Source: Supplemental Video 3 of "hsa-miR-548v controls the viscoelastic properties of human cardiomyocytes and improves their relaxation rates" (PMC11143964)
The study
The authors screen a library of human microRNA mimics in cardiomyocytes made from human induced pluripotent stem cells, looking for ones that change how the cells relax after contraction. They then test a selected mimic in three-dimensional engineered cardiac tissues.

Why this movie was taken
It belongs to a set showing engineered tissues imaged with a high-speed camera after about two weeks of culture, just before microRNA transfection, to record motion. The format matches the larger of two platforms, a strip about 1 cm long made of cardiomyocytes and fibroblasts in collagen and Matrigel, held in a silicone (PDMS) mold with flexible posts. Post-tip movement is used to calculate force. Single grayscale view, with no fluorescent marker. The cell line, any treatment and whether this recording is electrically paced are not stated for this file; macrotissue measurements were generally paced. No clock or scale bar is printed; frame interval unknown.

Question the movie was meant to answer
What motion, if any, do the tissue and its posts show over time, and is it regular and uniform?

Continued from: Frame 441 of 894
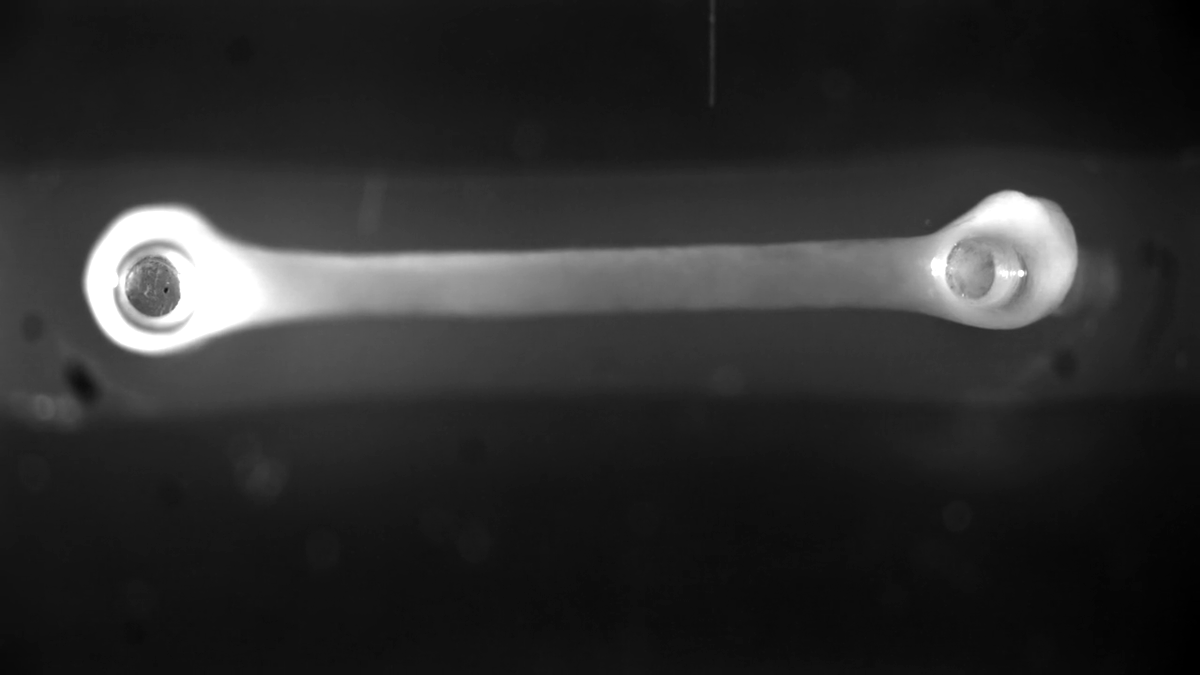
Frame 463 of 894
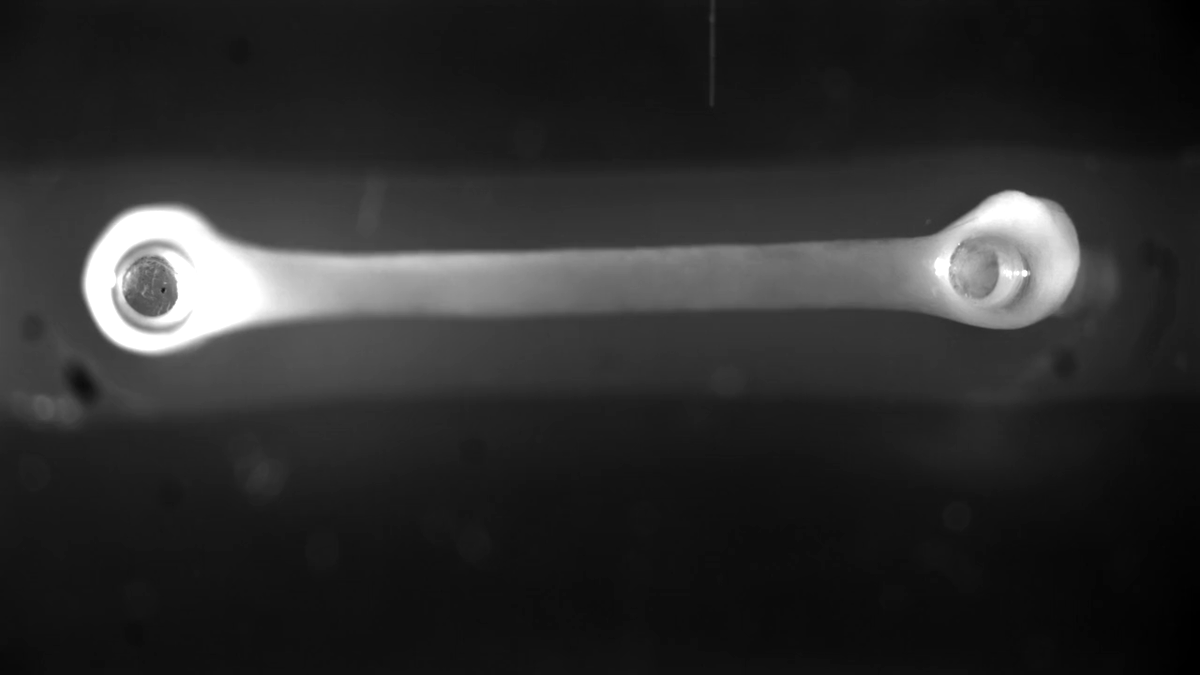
The strip loses the last of its active force and settles into diastole. Both post tips move slightly outward after frame 441, confirming that the tissue was still shortened there. Most of this small recoil is over by about frame 448-452, after which the ends hold almost still through frame 463. The final third of the seventh beat's displacement therefore takes roughly as long to recover as the first two-thirds did, a slow tail that fits the last attached cross-bridges releasing as calcium is cleared, with viscous drag in the collagen matrix possibly contributing.

The resting plateau again shows no extra beat and no creeping tension, so calcium is probably low enough between beats to keep the muscle from activating. Elastic posts and passive matrix tension then set its length. With onset near frames 410-418 and recent intervals of 62-66 frames, an eighth beat would be expected around frames 472-484; this rest does not yet test the rhythm.

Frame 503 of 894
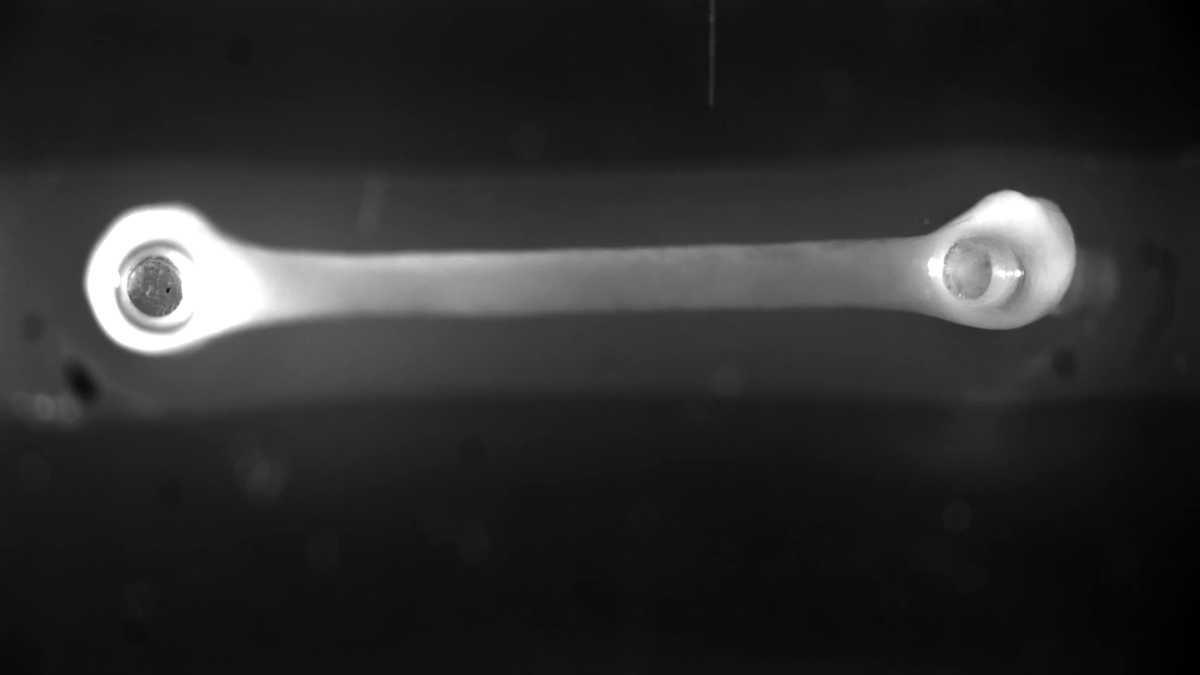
The strip fires an eighth beat inside the forecast window, so the rhythm holds for another cycle. Both post tips stay at diastolic length through frame 476, and the off-centre post has only just begun to move inward at frame 483. It is near full displacement by frame 490 and still there at 496, with the opposite post joining the stroke. This onset follows the seventh by about 66 frames, which still does not separate pacing from a stable intrinsic pacemaker.

By frame 503 about half of the displacement is recovered, so calcium is probably falling and cross-bridges are detaching, but the muscle still carries active force.

At the peak, the tips close about 2.6% of the distance between them. The shaft itself shortens less, about 1.6%, because the tips swing farther than the tissue they hold. Its parts move in a graded way from one collar to the other, with no long stretch being pulled out passively. The cardiomyocytes therefore work under nearly isometric load, turning most of their activation into tension against the posts. Small tip movement need not mean weak muscle, because force also depends on post stiffness.

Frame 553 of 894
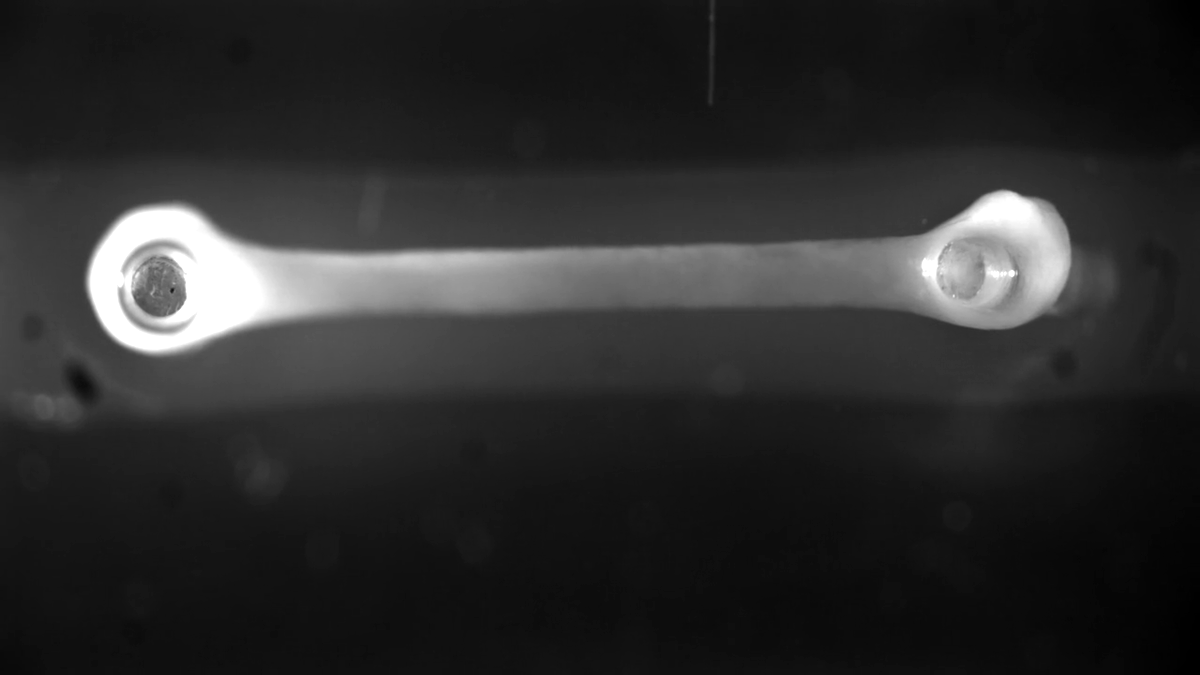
The strip finishes relaxing from its eighth beat, rests, then contracts a ninth time. Most of the displacement left at frame 503 is recovered by about frame 511, and the last traces are gone by roughly frames 520-528, the same slow ending seen before as the remaining cross-bridges detach. The off-centre post shifts slightly inward by frame 545, and by frame 553 both tips have been pulled strongly inward. The peak may still lie ahead.

The ninth onset, near frame 543, comes about 60 frames after the eighth, a little early. As in the slightly early fourth beat, the shaft beside the opposite post leads, here by about three frames. Early timing and changed order appear together a second time, which strengthens the idea that a second site near that post sometimes fires first, although only motion is recorded.

The visible contraction and relaxation together fill about half of each cycle, leaving roughly 28-33 frames of rest. During that pause the sarcoplasmic reticulum probably finishes reloading calcium for the next beat. At a faster rate, or with slower calcium removal, the rest would shrink and residual tension could carry over.

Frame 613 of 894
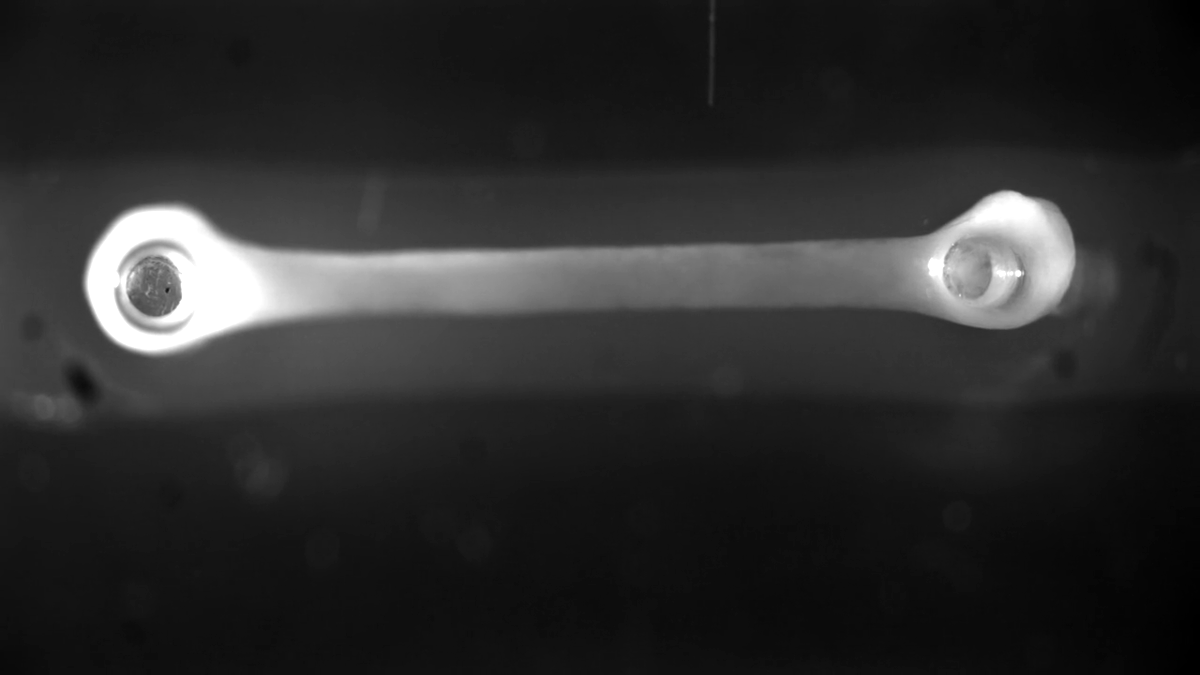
The strip relaxes from its ninth beat, rests, and begins a tenth. By frame 563 the off-centre post has recovered roughly 40% of its displacement, so the peak had passed. Only a trace remains at frame 573 and almost none by 583, with the opposite post recoiling in step. Cross-bridges are probably detaching as calcium is removed, letting the posts re-lengthen the muscle.

Both tips stay still through frame 603, a rest of about 30 frames like most of the earlier ones. By frame 613 both have moved inward, the off-centre one about halfway, so force is probably still rising. The off-centre end of the shaft is again the earlier one, so the ninth beat's changed order did not persist.

The tenth onset follows the slightly early ninth by about 66 frames, again an ordinary interval counted from the early beat. Five cycles since the fifth beat span about 327 frames, a mean near 66. Resting length again returns without residual tension. An early beat that resets the rhythm fits intrinsic pacemaking better than a fixed external clock, but the margin is only a few frames and pacing cannot be excluded.

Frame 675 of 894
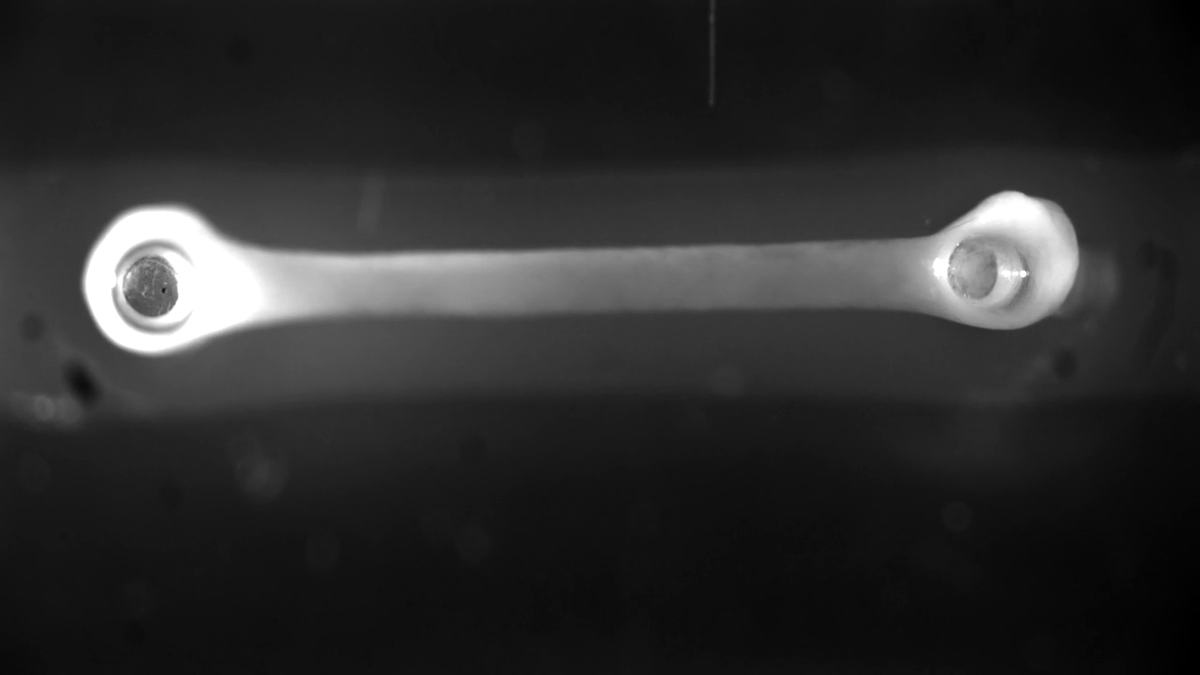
The strip finishes its tenth beat and rests, repeating the fifth beat's time course almost point for point. Frame 623 shows both post tips pulled farther inward than at frame 613, so the muscle was indeed still shortening. About two-thirds of the off-centre post's displacement is recovered by frame 634 and nearly all by frame 644. The fifth beat reached these same stages about 328 frames earlier, so the relaxation rate shows no visible drift across five cycles.

That stability suggests that calcium removal and cross-bridge detachment are holding steady, without obvious fatigue or calcium build-up, although motion reports them only indirectly. A repeatable relaxation phase is also what a pre-transfection baseline needs.

The tips hold at diastolic length through frame 665. By frame 675 the off-centre post may have edged inward, but the shift is near the sampling limit. At the 66-frame mean, the eleventh beat should be about halfway up near frame 679, so an onset now would fit.

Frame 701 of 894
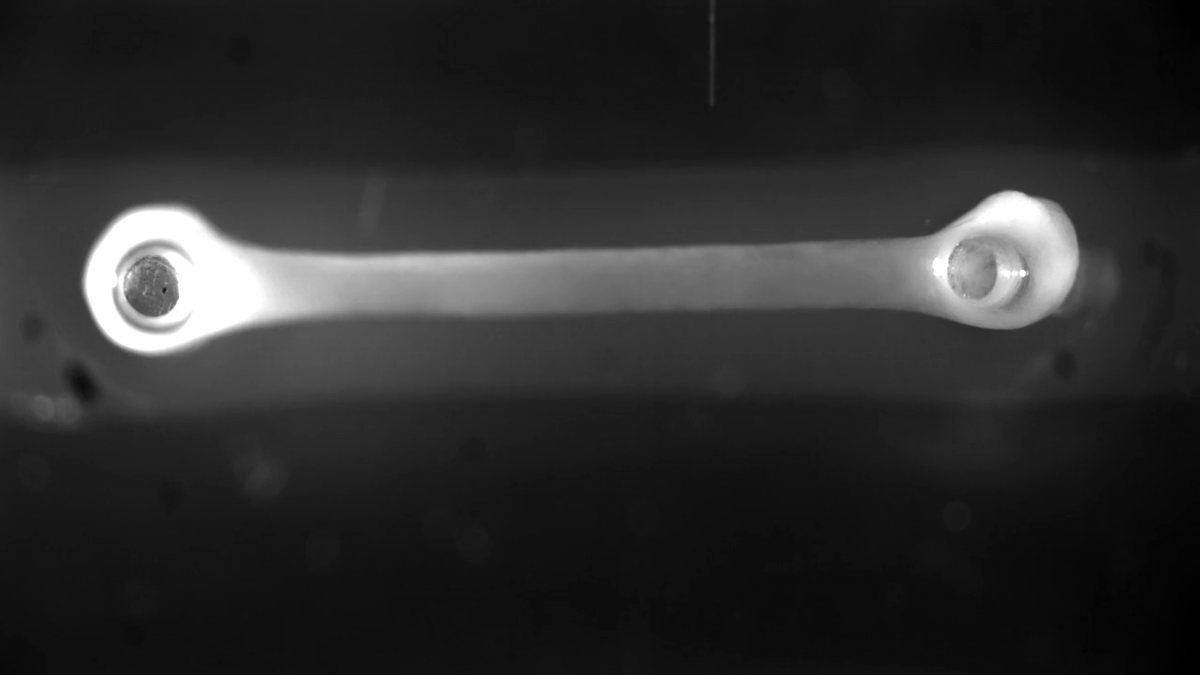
The strip runs through nearly all of an eleventh beat, with both post tips pulled inward together and then released. Most shortening comes in the four frames after 675, so excitation had probably begun by then. Displacement is greatest around frames 684-688, where the tips hold almost still: force levels off when cross-bridges that are still attaching roughly balance those letting go.

Release then starts gently. About two-thirds of the displacement remains at frame 692, but only a small part at 697, so the steepest recoil lies between them, followed by a slower finish. That S-shaped course is typical of heart muscle, where falling calcium first stops new cross-bridges forming before tension collapses, though calcium itself is unseen.

By frame 701 both tips are back near their frame 675 positions. Because that frame may already have held slight tension, full diastole is not yet certain. The beat comes a frame or two ahead of my forecast, within sampling error, so the rhythm stays steady.

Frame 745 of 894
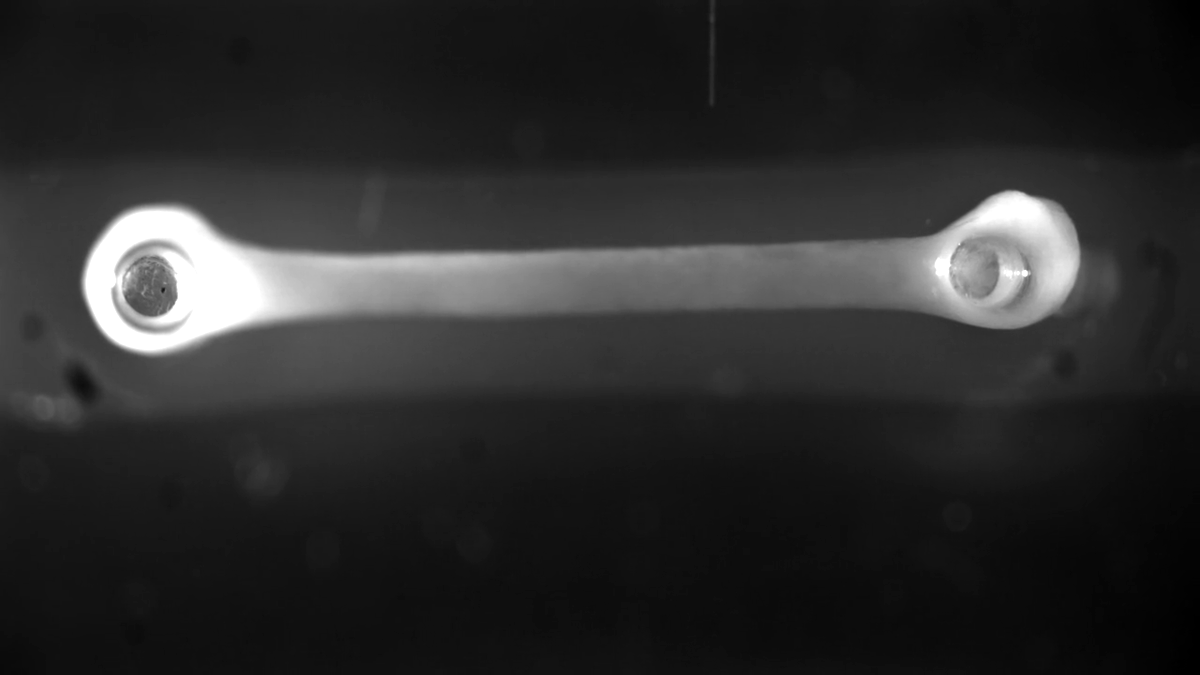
The strip gives up its last active force after the eleventh beat, then stays in an unusually long diastole. Both post tips settle slightly outward after frame 701, mostly by about frame 716, so some cross-bridges were probably still attached at 701. From then on the ends show no inward pull, even at frame 745.

At the 66-frame mean, the twelfth beat should have been about halfway up near frames 743-745. It is therefore late: rest has lasted almost 40 frames instead of about 30. The muscle lengthens by only another 2% or so of a stroke during this pause, so active relaxation was essentially complete and slow recoil of the passive matrix and posts sets its length.

My claim that the rhythm was steady now looks too strong. A delay of a few frames fits a spontaneous pacemaker depolarizing more slowly before threshold. A missed paced beat would instead leave the strip silent until roughly frame 805, so the next onset should help separate them.

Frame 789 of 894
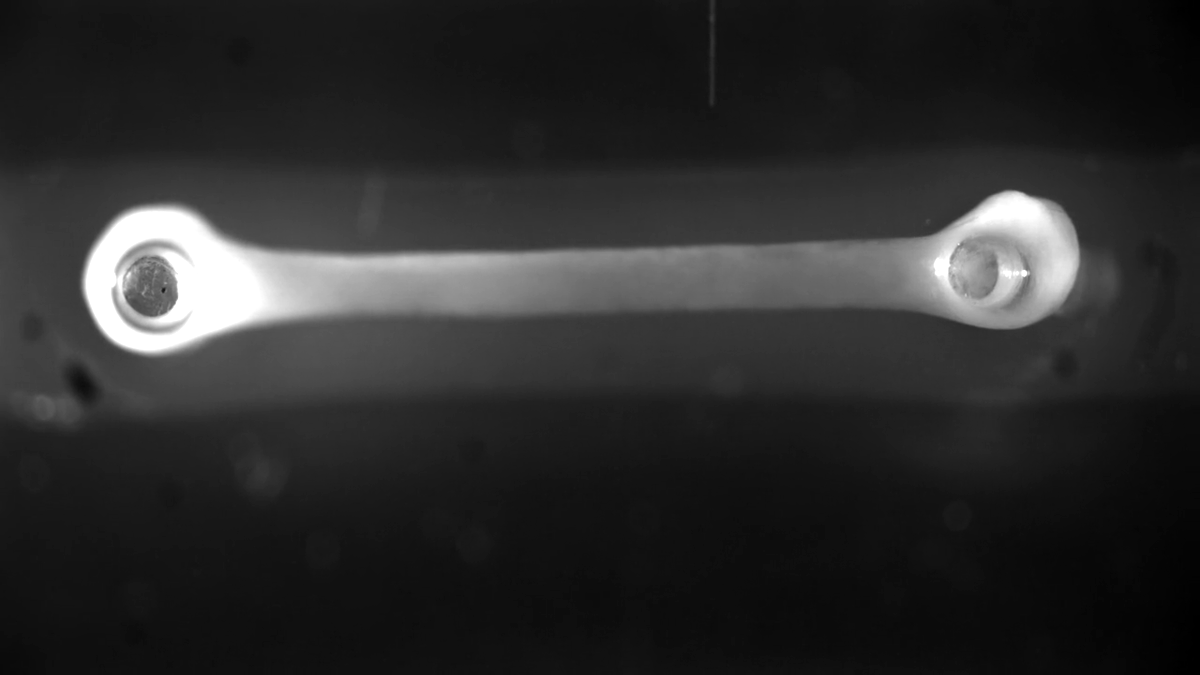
The strip fires its twelfth beat late and then relaxes almost fully. Both post tips hold still through frame 752, but by frame 760 about two-thirds of the shortening is done, so calcium-activated cross-bridges again shorten the muscle within a few frames. Displacement is greatest near frame 766, about 4% less than in most beats. Nearly half is recovered by frame 774 and about 85% by 782, with only a trace left at 789, so the longer pause has not obviously altered relaxation or strengthened the beat.

The onset follows the eleventh by about 78 frames, so the delay is nearer 13 frames than the "few" I suggested. A missed beat under regular pacing should have doubled the interval to about 131, so that explanation is now unlikely.

The order along the shaft is reversed again, more clearly than before: muscle beside the opposite post reaches half its travel about four frames before muscle beside the off-centre post. Probably the usual site failed to fire in time and a site near the other end took over. That usual site could be an intrinsic pacemaker or a stimulus that failed to capture. Less synchronous activation might also explain the slightly smaller stroke.

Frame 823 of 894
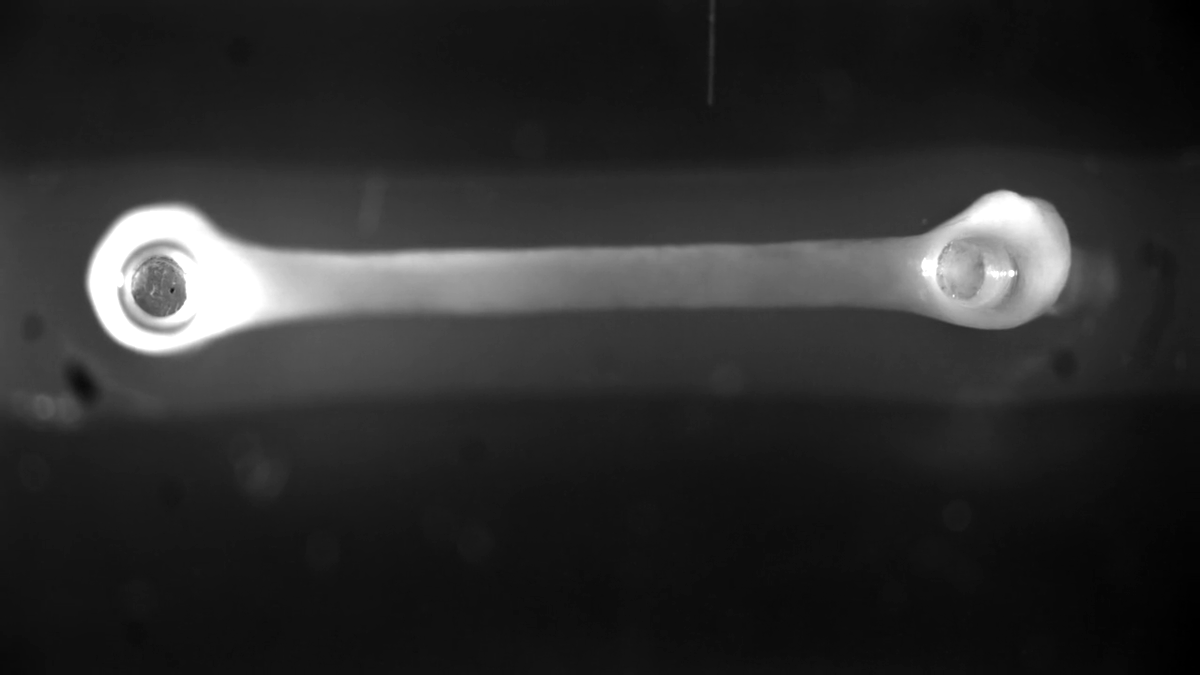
The strip rests briefly, then contracts a thirteenth time, earlier than the usual interval. Both post tips hold diastolic length through frame 806, so the trace at 789 was practically the end of relaxation. By frame 812 the tips have covered about 30% of their movement. They keep going at a slackening pace to 823, where force is probably at or near its peak.

Onset near 810 follows the twelfth by only about 57 frames, so the long interval is followed by a short one. The shaft beside the opposite post again leads, by two to three frames, as in the twelfth beat. The same site near that post has probably fired twice in a row, now before the usual site could.

The eleventh-to-thirteenth span is about 135 frames, close to two normal cycles, which alone would suggest that the usual schedule had been kept. The reversed order argues against that, because a beat returning on schedule from the usual site should restore the usual direction. Competition between two spontaneous pacemaking sites fits best, although motion gives only indirect evidence of where excitation starts and pacing with poor capture remains possible.

